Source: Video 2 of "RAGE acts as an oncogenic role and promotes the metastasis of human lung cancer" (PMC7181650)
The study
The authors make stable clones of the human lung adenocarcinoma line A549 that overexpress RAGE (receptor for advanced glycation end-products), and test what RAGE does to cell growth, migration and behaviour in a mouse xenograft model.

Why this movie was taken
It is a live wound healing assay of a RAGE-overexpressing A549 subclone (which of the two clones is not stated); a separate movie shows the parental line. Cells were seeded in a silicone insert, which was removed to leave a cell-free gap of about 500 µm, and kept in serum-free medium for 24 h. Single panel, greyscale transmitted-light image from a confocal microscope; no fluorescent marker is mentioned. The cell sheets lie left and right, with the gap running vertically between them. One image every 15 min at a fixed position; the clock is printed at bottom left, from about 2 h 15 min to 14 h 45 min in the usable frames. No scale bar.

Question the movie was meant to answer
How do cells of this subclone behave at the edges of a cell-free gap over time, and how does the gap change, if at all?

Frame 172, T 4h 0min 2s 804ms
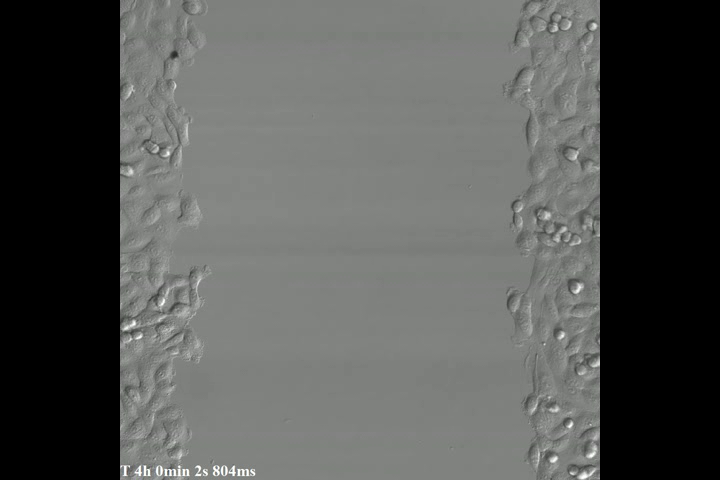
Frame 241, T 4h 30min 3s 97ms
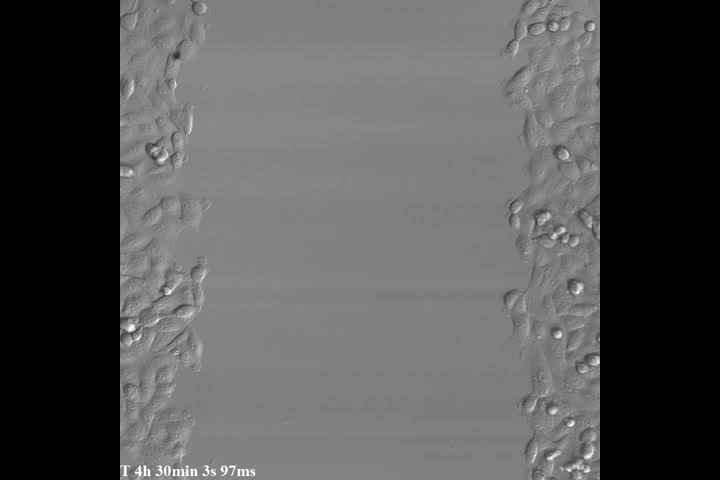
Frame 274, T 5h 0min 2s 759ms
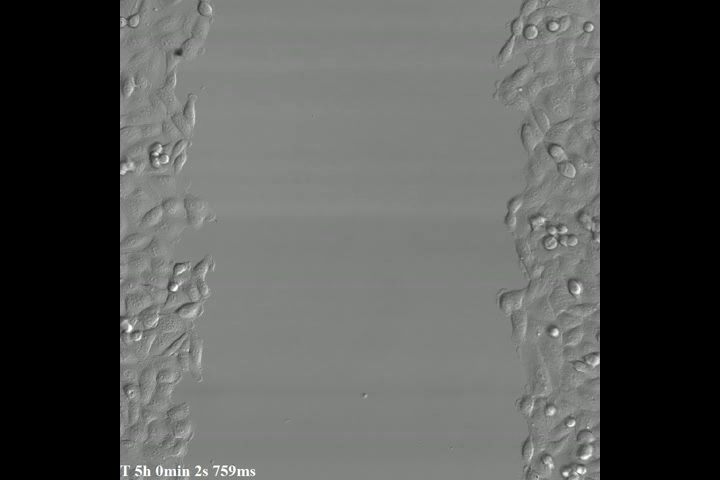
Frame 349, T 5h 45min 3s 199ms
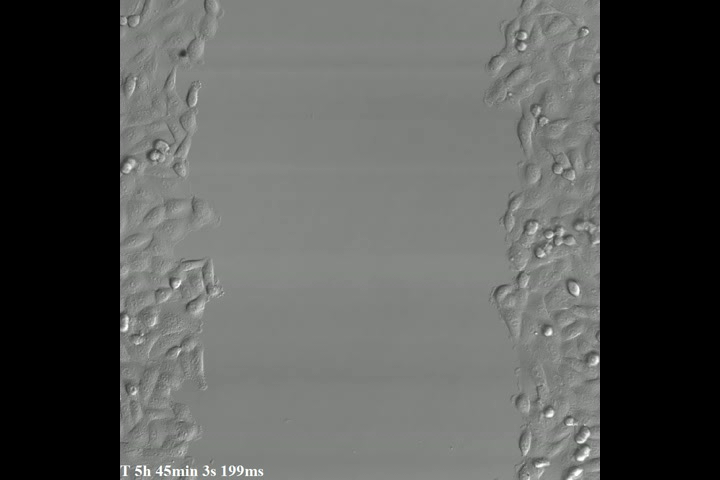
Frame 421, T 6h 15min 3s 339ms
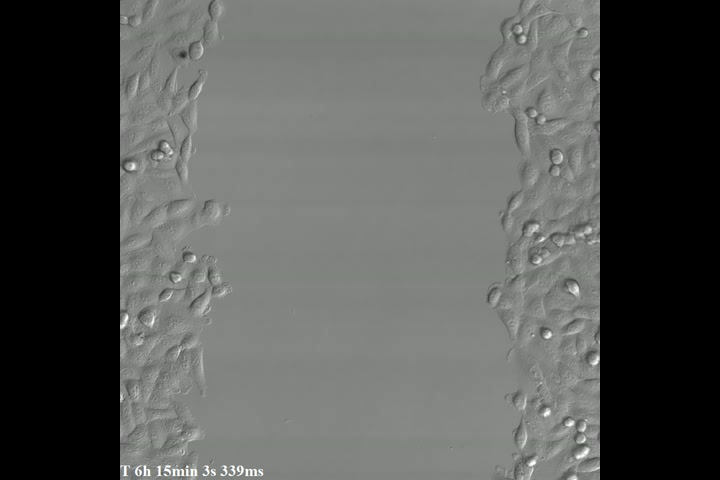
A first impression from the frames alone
A refractile, mostly rounded cell holds nearly the same place for about 11 h without dividing while the sheet moves past it. From about 3-4 h to 14h45 one bright cell stays recognisable at almost the same place. It never flattens or splits. It becomes oval or diamond-shaped around 5h30-6h45 and rounds again, which suggests a living cell rather than inert debris. Over the same period the margin beside it advances many times farther than it does. The sheet therefore seems to flow around or beneath it. It could be gripping the substrate at one point, sitting on top of the monolayer, extruded but tethered, arrested in mitosis or quiescent. The notes treat rounding as mitosis, contraction or poor adhesion, and this cell fits none of these cleanly because of its duration.

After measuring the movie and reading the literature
A round cell stays put as neighbours pass
In a healing sheet of lung cancer cells, one bright round cell barely moved for 12.5 hours while flat neighbours slid past it. Other long-lived round cells did not all do this, and one in the unmodified parental line did, so it is best read as an ordinary loosely attached cell.

The height, attachment, viability and cell-cycle state of this cell cannot be tested in single-plane transmitted light, and a test across other round cells went against a general rule. Only 2 of 7 long-lived round or oval cells clearly lagged behind their neighbours throughout: the one reported and one parental cell.

For the cell reported, the first reader saw correctly. It is recognisable in all 51 consecutive 15-minute images, from 2h15 to 14h45. No other cell rounds in its place, no image is missing, and drift is at most 3 px. It never spreads or completes a division, though its last side lobe is cut off by the end of the movie.

The size of the lag needs correcting. The margin advances 117 px, but deep cells always travel less than edge cells. Against flat cells at its own depth, the cell moved 10-13 px while 24 tracers moved a median of 41-45 px, none as little as the cell. Many tracers fail a forward-backward check late on; those that pass give 33-39 px. Patch flow is more cautious, at 21-28 px against 14 px, and the neighbourhood nearly stops after 10 h. The sheet does slip past this cell, about three- to fourfold by tracers and up to twofold by the cautious measure.

It is probably alive: it draws into a teardrop, rounds again and produces passing lobes. Slow death is not excluded. Mitotic arrest is unlikely, since it reshapes, and one nearby cell went from rounding to two daughters in about half an hour.

RAGE is not needed. A parental cell stayed round for 11.25 h and moved 6 px against a neighbour median of 17 px. Conversely, three other RAGE cells did not lag: two outran their neighbours and one kept pace. With one movie per line, no difference in frequency can be claimed.

The simplest reading is a loosely coupled cell on or barely within the sheet. The mixed speeds of such cells fit poor coupling; why this one stays put, by slip or by an anchor, is untested. The nearest paper opened describes extruded cells that turn bright and stay transiently attached to the surface, and excludes those present at the start. What remains new is the measured lag of two cells. The source passages and figures read do not mention it. A z-stack with membrane and viability labels would decide.

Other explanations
1. Living cell anchored to one substrate point, neighbours flowing around or under it: about 13%. For: pointed lower tip at 5h15-6h45, small excursion (13 px). Against: the tip disappears later without release. Test needed: z-stack or adhesion label; cannot be run.

2. Slowly dying or dead cell: about 8%. For: side lobes. Against: reversible reshaping over hours, no fragmentation. No viability marker, so not excluded.

3. Prolonged mitotic arrest: about 5%. For: round, bright, undivided. Against: teardrop reshaping; one neighbouring mitosis took about 30 min from rounding to two daughters (n=1); no antimitotic drug described. No DNA marker. 

4. A RAGE effect: about 3%. Against: a parental cell does the same, while 3 of 3 other RAGE cells do not. One movie per line, so not a statistical test.

5. Different cells in succession, stage drift or frozen images: under 1%. One object in 51 images, drift 3 px or less.

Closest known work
Nearest: PMC13621968 (preprint; opened, passages). Methods: extruding cells round up, turn phase-white and either float free or remain transiently attached at the monolayer surface; cells already extruded at the start are excluded. Same: bright, round, undivided cells lingering on a monolayer. Differs: MDCK and 16HBE, no gap, 4 h imaging, no slip measured; serum-free medium alone did not raise extrusion. Left as new: only the measured lag of one A549 cell (and one parental cell) behind a moving sheet for 11-12.5 h.

PMC5341750 (opened, passages): A549 cells round up and almost detach without dying after TRPC6 inhibition, mostly S-G2/M. Differs: induced, not tracked against a sheet.

PMC12650875 (opened, passages): full-length RAGE increases spreading in HEK293, the opposite of a RAGE-caused round cell; different cell type.

PMC4337653 (opened, passages): defective extrusion leads to cell masses; no gap assay.

PMC4174518 (opened, passages): label-free wound assay; nothing relevant found.

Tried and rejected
A general claim that round cells are left behind by the sheet: rejected, 2 of 7. Automatic census: inflated by border detections, identity swaps and a dark particle, so not used to compare lines. Ring-median flow (30 px) and fixed-position patch flow (21-28 px) are partly Eulerian and underestimate neighbours, but are reported. A larger tracer run returned no output and was repeated in smaller windows. An earlier reading that the second RAGE cell merely moves more was too weak: it outran its neighbours. Ten literature searches (31 and others) found no direct description; that does not prove absence.

